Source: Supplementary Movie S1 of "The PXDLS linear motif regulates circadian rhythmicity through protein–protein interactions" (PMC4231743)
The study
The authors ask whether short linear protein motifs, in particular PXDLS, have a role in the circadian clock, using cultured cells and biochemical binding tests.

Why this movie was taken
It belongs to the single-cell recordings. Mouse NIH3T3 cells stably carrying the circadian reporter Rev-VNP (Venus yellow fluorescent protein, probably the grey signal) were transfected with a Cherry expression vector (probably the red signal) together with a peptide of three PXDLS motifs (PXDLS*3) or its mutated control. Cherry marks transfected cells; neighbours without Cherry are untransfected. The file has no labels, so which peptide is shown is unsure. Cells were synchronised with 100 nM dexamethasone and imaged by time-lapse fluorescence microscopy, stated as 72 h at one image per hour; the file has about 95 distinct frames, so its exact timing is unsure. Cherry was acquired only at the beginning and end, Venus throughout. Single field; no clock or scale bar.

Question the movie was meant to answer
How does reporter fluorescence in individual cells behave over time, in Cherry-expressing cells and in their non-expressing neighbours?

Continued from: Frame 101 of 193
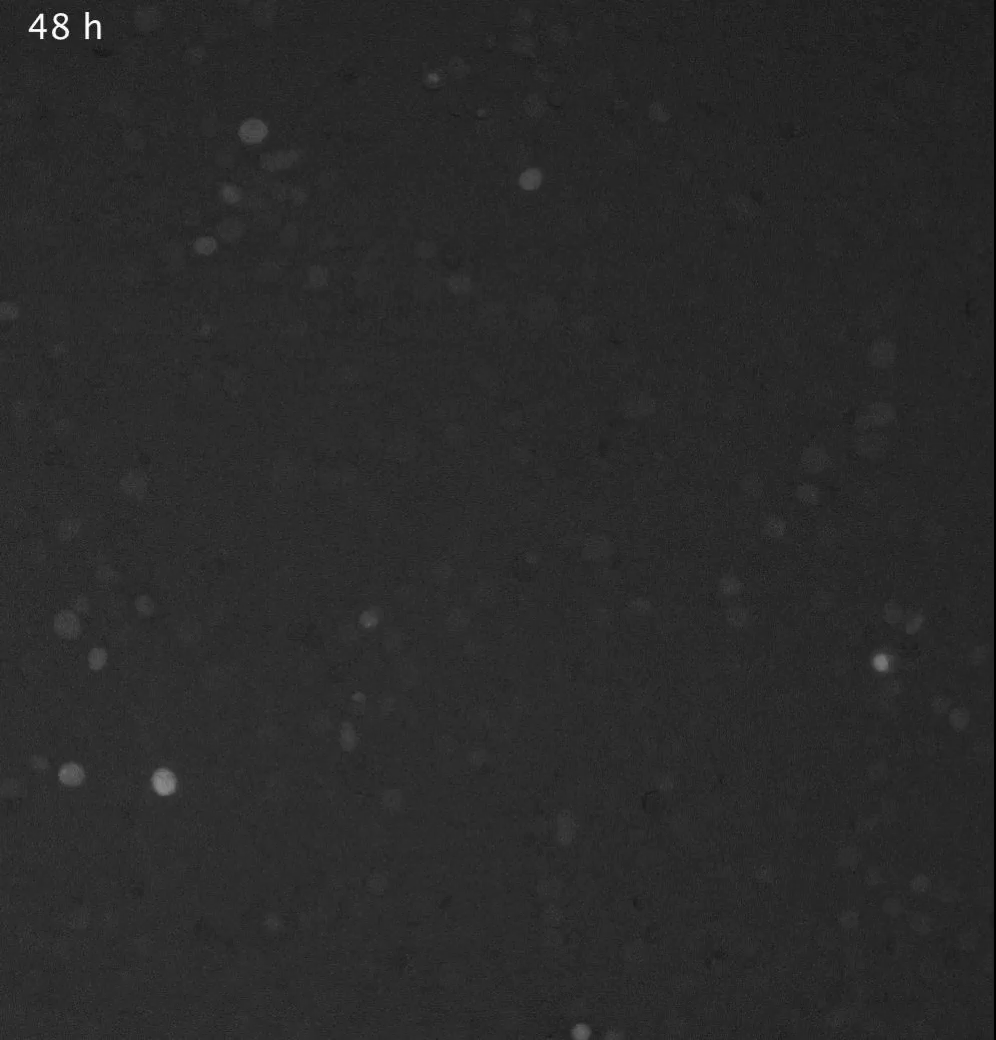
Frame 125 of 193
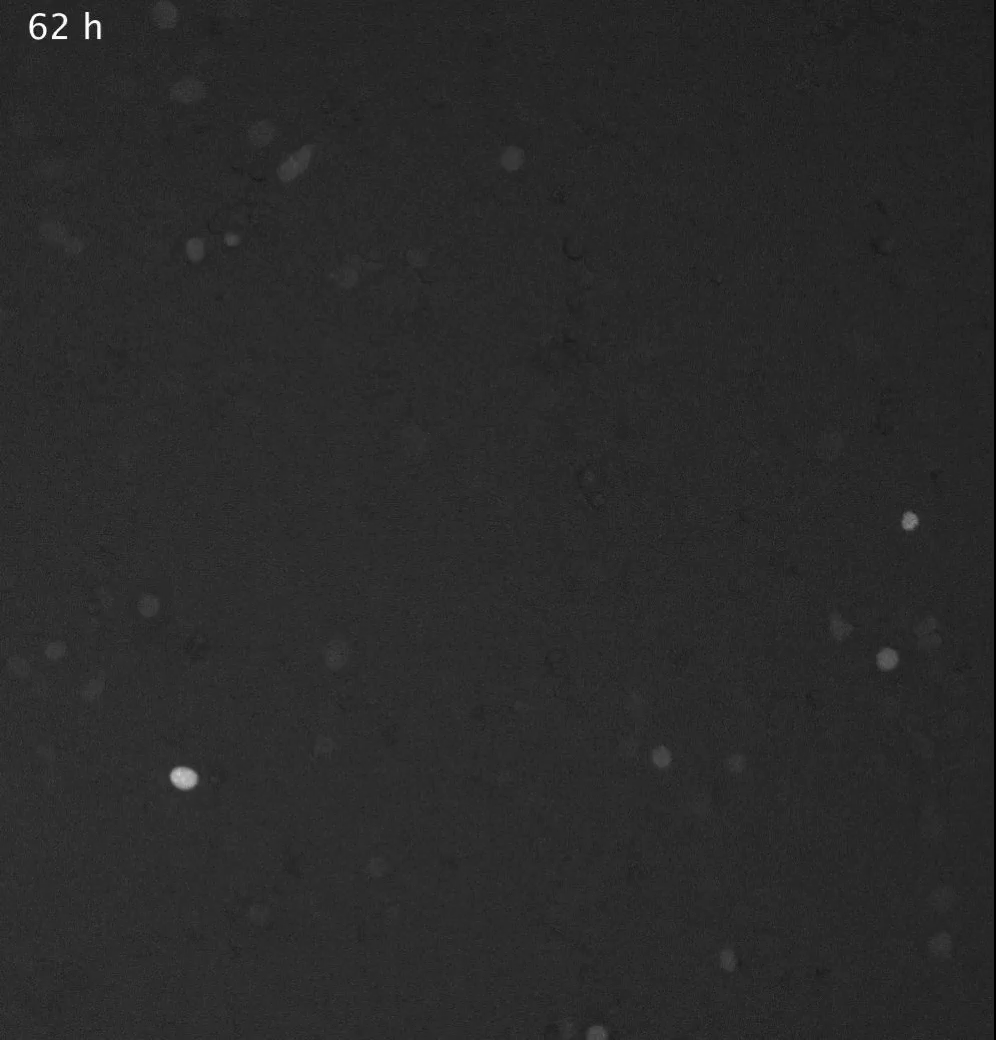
The clocks pass a weak third crest and lower Rev-VNP again. Faint nuclei are most numerous at 49-51 h, then most sink to background by 59-62 h. The crest comes about a day after the one at 26-27 h, as recurring PER/CRY repression predicts. The round upper-left nucleus crests near 50-52 h at almost the level of its crest near 26 h, then fades, while the elongated one beside it brightens from about 56 h. A nucleus left of centre crests alone near 54-56 h. Toward the top centre, one nucleus crests near 49 h and fades by 56 h as its neighbour, last bright at 35-36 h, returns; each keeps its own daily cycle in near antiphase. Phases are therefore widely spread, which flattens the shared crest.

The brightest lower-left nucleus keeps climbing to a crest near 58 h and only then turns down, so it may be a late phase, a slow rhythm or stress.

The compact nucleus at right becomes larger and rounder after about 52 h as its Venus falls, so it is more probably a living cell spreading again than a dead body. Above it, a diffuse nucleus contracts to about half its area between 58 and 62 h. Its total Venus roughly doubles meanwhile, so contraction alone does not explain the brightening; promoter activity probably contributes, though condensation before death remains possible.

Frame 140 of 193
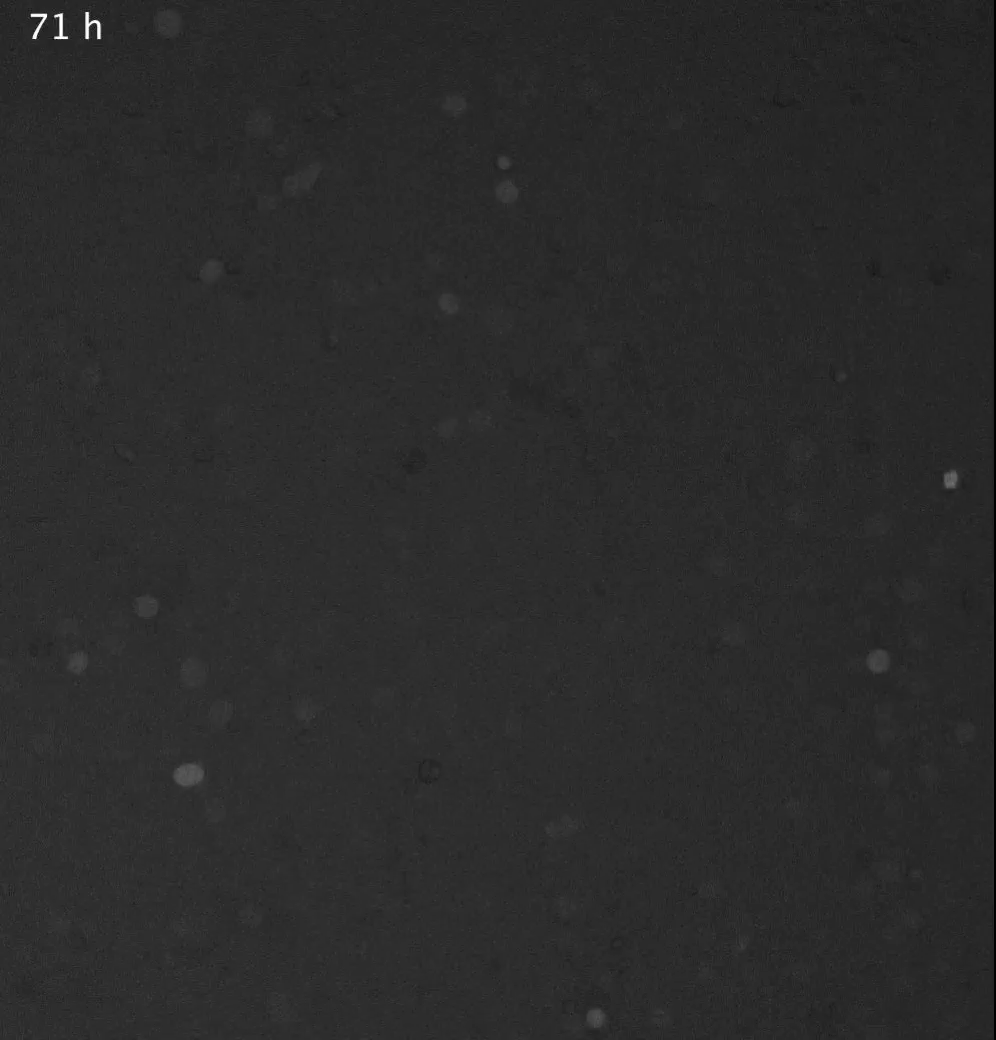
Many clocks pass through a third trough and begin to leave it. Rev-VNP output is lowest around 66-69 h, when even nuclei that had stayed visible in the lower right fade. By 69-71 h faint nuclei return in the lower left, along the right side and toward the top centre. This comes roughly a day after the recovery at 44-48 h, as expected if PER/CRY repression lifts again, but the rise is weak, probably because phases have spread. Toward the top centre, the earlier nucleus of the antiphase pair returns about a day after its last rise, while its neighbour contracts to a bright speck at 70-71 h, probably dying.

The brightest lower-left nucleus loses most of its Venus steadily from 62 to 71 h while staying smooth and intact. Its reporter is therefore not permanently on; a delayed circadian fall or fading stress response could explain it.

The contracted nucleus at right keeps gaining Venus to about 64 h, then loses almost half by 71 h without breaking up. A late-phase clock would do this; slow loss from a condensed, dying cell remains possible. A left-edge nucleus shrinks by 66 h and disappears by 69 h, probably another loss. The round nucleus below the contracted one dims by about half between 60 and 70 h as it enlarges, so part of the change is dilution.

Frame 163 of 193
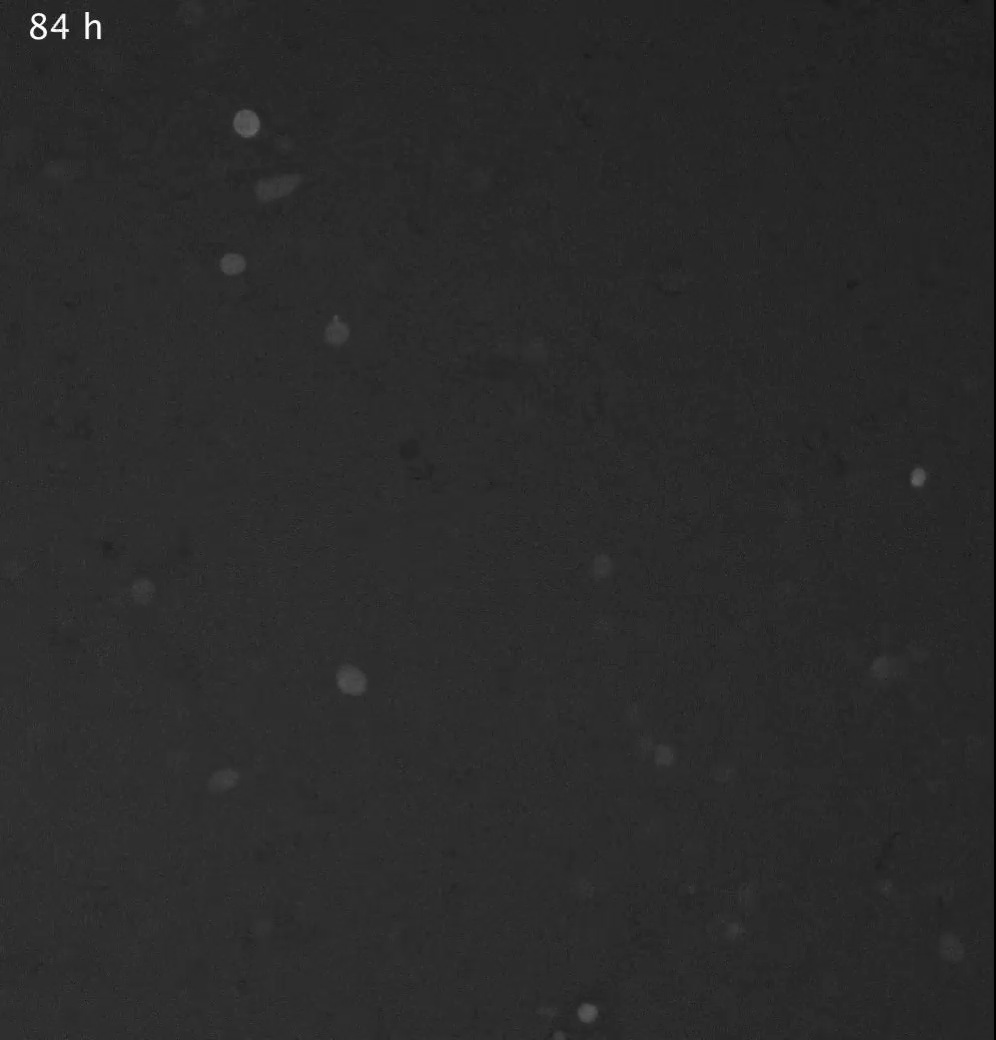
The clocks pass a fourth, weak Rev-VNP crest. Faint nuclei are most widespread around 73-77 h, about a day after the 49-51 h crest, and most sink again by 82-84 h, as recurring PER/CRY repression would predict.

Individual cells still oscillate despite their spread phases. The round upper-left nucleus rises from 71 h and stays bright from 78 to 82 h, about a day after its previous high and at least as bright as then, so this cell's clock is not damping. Its elongated neighbour dims, then recovers by 82-84 h, again lagging and again about a day after its rise from 56 h. The surviving nucleus toward the top centre crests near 74-75 h, also about a day after its last. Desynchrony and cell loss therefore explain much of the flat shared crest. Another nucleus left of centre rises from 77 h as neighbours fall, while the formerly brightest lower-left nucleus remains low.

The contracted nucleus at right sinks to about a fifth of its 64 h level by 79 h, then more than doubles by 84 h while keeping its size. A condensed dead cell should not resume, so if this is the same nucleus it is alive and still cycling. The round nucleus below it fades and blurs at 84 h, possibly through defocus.

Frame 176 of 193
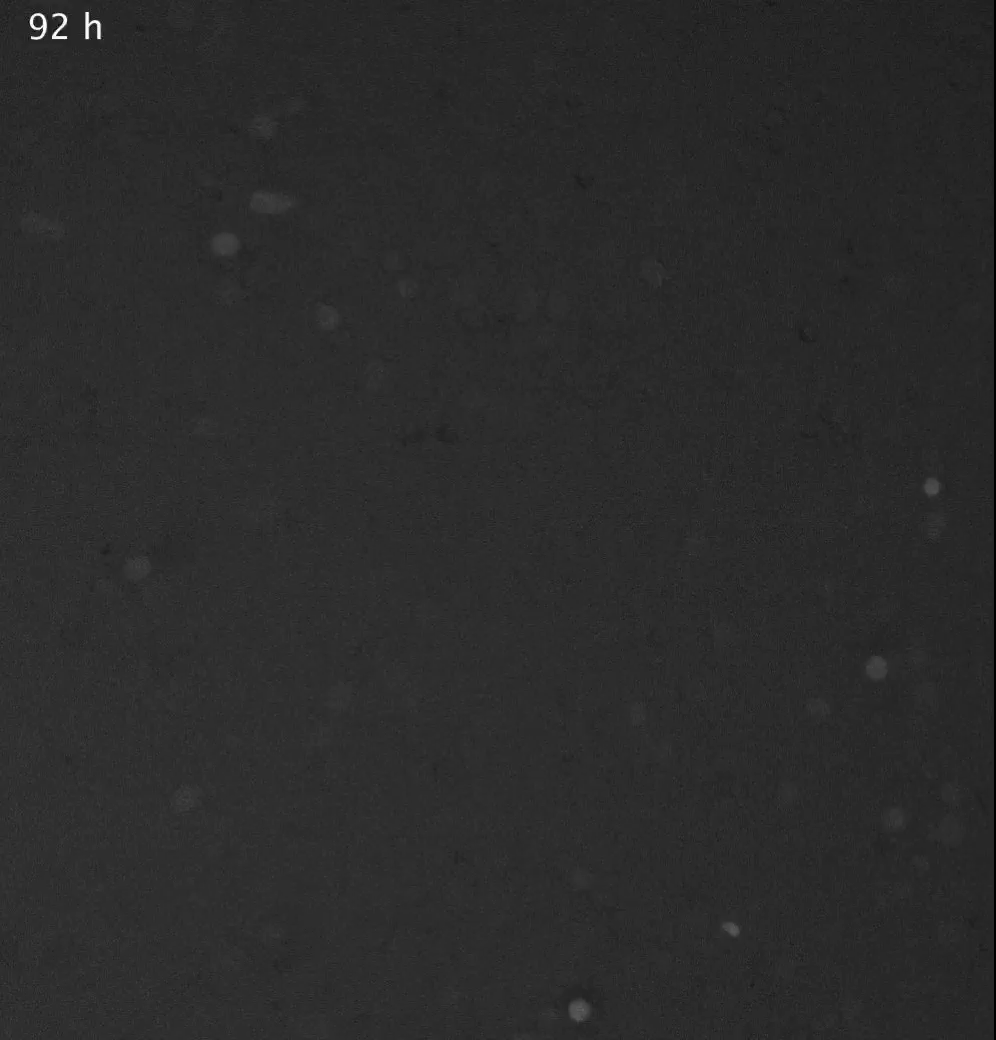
The clocks spend most of this interval in a fourth, poorly shared Rev-VNP trough, about a day after the lowest output at 66-69 h. The nucleus left of centre loses its Venus smoothly from about 85 h, halving in little more than two hours without breaking up, as expected if Rev-erbα transcription falls and unstable reporter clears. The round upper-left nucleus also fades, having already lost more than half of its crest by 86 h. Its elongated neighbour does the opposite and gains Venus to a crest near 88 h, while the nucleus below keeps most of its own, so phases remain spread. By 90-92 h faint nuclei reappear toward the top centre and lower right, possibly the next recovery.

At right, the round nucleus that had blurred at 84 h is sharp again from 85-86 h and stays visible, which favours defocus or a brief shape change over loss. The compact nucleus above it gains Venus to a crest near 87 h and then dims, about a day after its crest near 64 h. It is small but stays intact, so a living, rhythmic cell fits better than death. A diffuse lower-right nucleus condenses into a bright, lobed body, probably dying. Without Cherry, no peptide effect can be assigned.

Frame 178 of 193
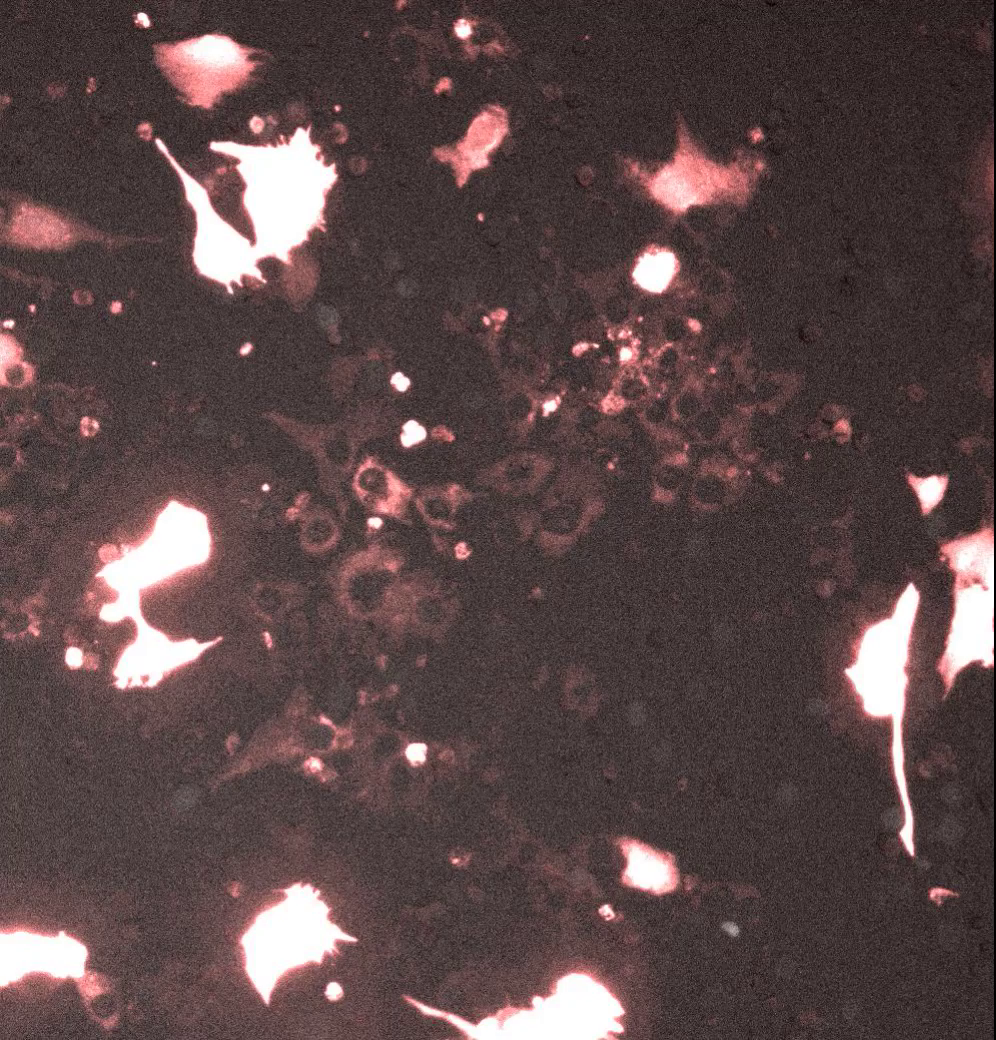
The restored Cherry signal finally assigns several late reporter nuclei to transfected cells. The elongated upper-left nucleus and the one just below it coincide with two strongly Cherry-positive cells, and the round nucleus at right and the bright one at the bottom edge also lie within such cells. I had followed the elongated nucleus through crests near 34, 62 and 88 h, so its transfected cell still cycled, though its Cherry status in between is unknown. The compact nucleus at right sits in a small, triangular Cherry cell; it had crested near 64 and 87 h, so transfection and compactness did not stop its rhythm. The round nucleus at right, which also lay in a Cherry cell at the start, showed no clear daily cycle. The round upper-left nucleus, which cycled strongly, appears to lie outside the strong Cherry bodies.

Strong Cherry cells cover only about 4% of the field, yet hold six of its ten brightest nuclei. Their cytoplasm shows no excess Venus signal, which argues against Cherry leakage. Still, several visible nuclei, including the one left of centre and the lobed lower-right body, are in cells without Cherry. Compact, lobed Cherry bodies near the centre are probably apoptotic remains. Faint cytoplasmic signal sparing nuclei is probably autofluorescence. Without knowing which peptide is present, these matches cannot show its effect.

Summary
These NIH3T3 fibroblasts each run their own clock. From other work, CLOCK:BMAL1 drives Rev-erbα, and PER/CRY later represses it; Rev-VNP is a short-lived nuclear Venus (PMC2915961) that should follow that output with some lag. Output was high at the start, peaked at 2-3 h, and fell together from 4-5 h to a trough at 17-18 h. It crested again at 26-27 h, 49-51 h and 75-77 h, with troughs at 39-43 h, 66-69 h and the late 80s. The interval of about 25 h fits a circadian loop and the 25 h reported for this line in serum (PMC2915961); the recoveries rule out bleaching alone.

The second crest reached only about a fifth of the first, and the later ones less. Single cells did not all damp: one round upper-left nucleus crested near 4, 26, 52 and 80 h, its last three crests about equal. Spreading phases and cell loss therefore explain much of the later flattening, though not the drop after the first crest. Dexamethasone-aligned cells of this line also lose synchrony in other work (PMC4299496). Cells crawled, deformed their nuclei, probably divided, and some died.

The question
Partly answered. Individual nuclei rise and fall about daily, with phases increasingly spread; two neighbours toward the top centre alternate almost in antiphase. Cells without strong Cherry at the end take part, including the round upper-left nucleus. Some transfected cells also cycle: the elongated upper-left nucleus, in a strong Cherry cell at the end (frame 178), crested near 34, 62 and 88 h, and a compact nucleus at right, also Cherry-positive at the end, near 64 and 87 h. Another nucleus at right, in a Cherry cell at both ends, stayed visible throughout without a clear daily cycle.

The movie cannot compare the two groups reliably: Cherry marks only the ends (frames 1-18 and from 178), few transfected cells can be followed between them, and the peptide is unlabelled. It shows no effect that can be assigned to PXDLS.

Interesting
At the end, six of the ten brightest nuclei lie in strong Cherry cells covering about 4% of the field, and nuclei in such cells are roughly four times brighter than the others, against less than twofold at the start. Cherry leakage is unlikely, since their cytoplasm shows no excess. The peptide might raise or delay Rev-erbα output, but survivor bias, expression stress or the late phase of a few cells could mimic this. Confidence is low. Quantifying tracked cells with the wild-type and mutant peptides and Cherry alone would test it.

Brightening against the population can mean opposite things. Two nuclei near the centre brightened, then fragmented by 13-16 h, whereas compact bright nuclei at right looked condensed but persisted, and one went through a second crest. Stress, condensation and late phase all raise Venus. A constitutive nuclear marker with a caspase sensor would separate these.

One probably transfected nucleus left of centre repeatedly became lobed and smooth over the first hours, then gave way to two small bodies at 9 h, probably daughters. Pliable lamina or cytoskeletal force before division could explain it. The reshaping is clear, the link to division speculative. Imaging lamin, actin and a cell-cycle reporter at minute intervals would test it.

